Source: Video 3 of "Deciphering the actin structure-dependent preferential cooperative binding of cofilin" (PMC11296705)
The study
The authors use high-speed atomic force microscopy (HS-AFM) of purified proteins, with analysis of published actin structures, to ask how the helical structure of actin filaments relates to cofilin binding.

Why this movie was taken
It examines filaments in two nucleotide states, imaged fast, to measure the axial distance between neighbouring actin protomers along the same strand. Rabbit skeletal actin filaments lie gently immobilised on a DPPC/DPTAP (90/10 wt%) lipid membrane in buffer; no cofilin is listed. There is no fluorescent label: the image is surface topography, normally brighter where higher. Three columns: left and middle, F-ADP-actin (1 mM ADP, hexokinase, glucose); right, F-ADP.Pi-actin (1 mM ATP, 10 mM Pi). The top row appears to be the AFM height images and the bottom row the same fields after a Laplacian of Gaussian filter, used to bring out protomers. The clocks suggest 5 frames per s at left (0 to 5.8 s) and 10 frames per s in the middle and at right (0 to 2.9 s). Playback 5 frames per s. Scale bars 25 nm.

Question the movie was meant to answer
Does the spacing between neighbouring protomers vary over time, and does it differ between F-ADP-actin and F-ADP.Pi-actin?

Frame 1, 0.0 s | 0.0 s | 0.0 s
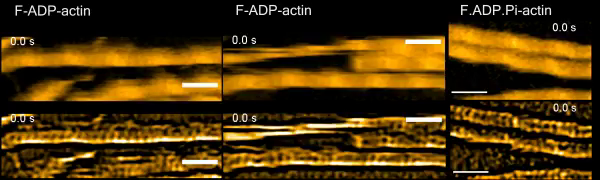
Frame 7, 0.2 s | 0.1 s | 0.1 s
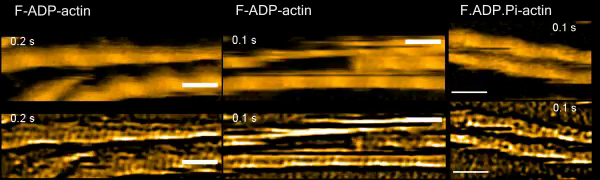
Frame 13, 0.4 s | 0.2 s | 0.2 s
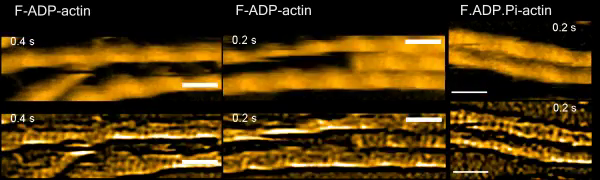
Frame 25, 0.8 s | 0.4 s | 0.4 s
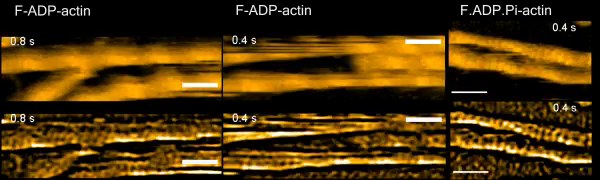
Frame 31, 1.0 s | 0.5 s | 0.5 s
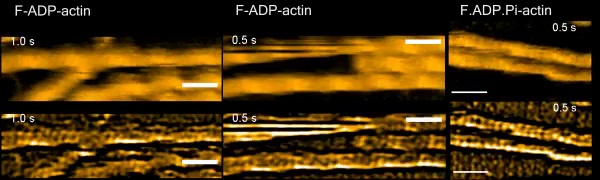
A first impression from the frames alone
Bare filaments have short half helices, and the protomer rungs independently agree with the crossovers. Earlier measurements: crossovers about 30 nm apart in F-ADP-actin and 32 nm in F-ADP.Pi-actin, with rung repeats of about 4.9/5.9 nm and 5.1/6.1 nm. Established helix geometry: the difference between the reciprocals of the two repeats is the reciprocal of the half helix, and their sum is the reciprocal of the rise. From the rungs alone this gives about 29 nm (ADP) and 31 nm (ADP.Pi), close to the directly seen crossovers and short of the usual 36 nm. That is about 11 protomers per half helix instead of about 13, and the count does not depend on the scale bar. Inference: without cofilin, these filaments may occupy an overtwisted state partway toward the cofilin-bound helix, which could favour cofilin binding. Rounding of the repeats leaves an uncertainty of about 3 nm, and few filaments were seen. Lipid charge or neighbour contact could cause the overtwist.

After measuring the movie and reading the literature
Short actin repeats, but subunit count stays undecided
All four long actin filaments measured in this movie show short crossover repeats (about 30 or 33 nm), but the subunit ripples cannot tell 11 from 13 subunits per half turn without trusting the scale bar, and no independent length standard was available to settle it.

The deciding test is missing: no independent length standard or raw corrected data exists here, so whether these filaments are overtwisted or merely drawn too short remains untested.

Actin's two strands normally cross about every 36 nm, with about 13 subunits between crossings; cofilin shortens this to about 27 nm. The first reader saw short repeats without cofilin and argued that subunit rungs independently confirm about 11 subunits.

The lengths are real in 4 of 4 long filaments: 30.4 and 30.0 nm in F-ADP, 32.5 and 33.5 nm in ADP.Pi. Rungs lie at 5.9 and 4.93 nm in F-ADP, and at 5.1 nm with weak companions in ADP.Pi. The rung calculation is precise only in the two F-ADP filaments.

The argument from rungs fails. Rung frequencies form a comb spaced by one over the crossover distance, as any ripple modulated by crossovers would. Agreement is therefore built in, and the comb fixes the subunit number only modulo two: 11.2 or 13.2 in F-ADP, about 11.7 or 13.7 in ADP.Pi. Choosing the lower value depends on the scale bar.

Evidence on the choice is mixed. For ordinary filaments shown too short: both ADP.Pi filaments have 6.3-6.4 main rungs per half helix, close to 6.2-6.3 in the two usable video 2 tracks, where the half helix is about 37 nm. Simulated helices never make the right-handed line as strong as the overtwist reading needs in ADP.Pi or in the middle F-ADP filament. Crossovers elsewhere are longer: medians of 34-39 nm in video 2, mostly 33-40 nm in traceable stretches of video 9, and means of 36.9 and 37.0 nm in the paper.

Against it: with bars trusted, the rise per subunit is 2.68-2.79 nm, near the accepted 2.75. The left F-ADP filament and a short stub are dominated by 5.9 nm, the normal left-handed line. A 7.3 nm companion is stronger than the shrunken model gives. The two states need different shrink factors. Simulations used spheres, and the video 2 control rests on 2 of 14 tracks.

I put display or scan scaling at about 55%, overtwist in F-ADP only at about 30%, and overtwist in both states at about 10%. The Methods mention correcting piezo nonlinearity; that it was omitted here is only inferred.

The biological idea, that spontaneously short bare half helices favour cofilin, is already proposed in the paper from a minority tail (5.8% in F-ADP). Ngo 2015, the nearest other paper opened, reports 36.8 nm controls. Only the uniform shortness of two F-ADP filaments would be new, if the scale holds.

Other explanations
1. Real overtwist (about 11.2 protomers) in the F-ADP fields only, about 30%. For: left filament and stub dominated by 5.9 nm, 7.3 nm companion, rise 2.68 nm; short half helices exist in the paper (8.2% with 5.5 pairs, 29.3 nm). Against: both long filaments are uniformly near 30 nm, while the paper puts 5.8% of F-ADP half helices below 30 nm; the middle filament's 4.93 nm line is too strong for n=+1.

2. Overtwist in both states, as first written, about 10%. For: rise 2.79 nm in ADP.Pi. Against: needs n=+1 to be the main line in 2 of 2 ADP.Pi filaments, never seen in simulation or in the usable video 2 tracks; 1.1% of ADP.Pi half helices are below 30 nm in the paper.

3. Neighbour contact or lipid charge as the cause of overtwist: untested in this movie. Weak evidence against contact: video 2 filaments also touch, on 90/10 lipid, with crossover medians of 34-39 nm, and Ngo 2015 paracrystals are 36.5 nm. Lipid charge was not varied in anything I measured.

4. Filter artefact: rejected, as the unfiltered rows carry the main lines.

5. Frame-rate distortion alone: weakened; 5 and 10 fps F-ADP fields agree. A common gain error is not excluded.

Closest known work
PMC11296705 (source, opened): same idea, that spontaneously short bare half helices favour cofilin. Differs: they are a minority tail.

PMC4337605 (Ngo 2015, opened), nearest other paper: same method; control half helix 36.8±4.3 nm, range about 26-45; paracrystals 36.5±3.0; bare neighbour of a cofilin cluster 28.8 nm. Differs: no uniformly short field without cofilin.

PMC9646526 (seen in a check, not opened): a lead only.

Left as new: only the uniform shortness of the two F-ADP fields, if the scale is right.

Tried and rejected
Rung tilt to identify line handedness: both F-ADP lines tilt the same way, where n=-1 and n=+1 should differ; window narrow and shear possible, so undecided. Half-filament spectra: too short for the ADP.Pi lines. Video 2 spectra: 12 of 14 tracks gave no usable rung line (maximum at the low-frequency edge; cause not found), so the control rests on 2 tracks. Video 9: several traces along curved filaments failed. Simulations used spheres, not atomic actin, so line strengths are a guide only.

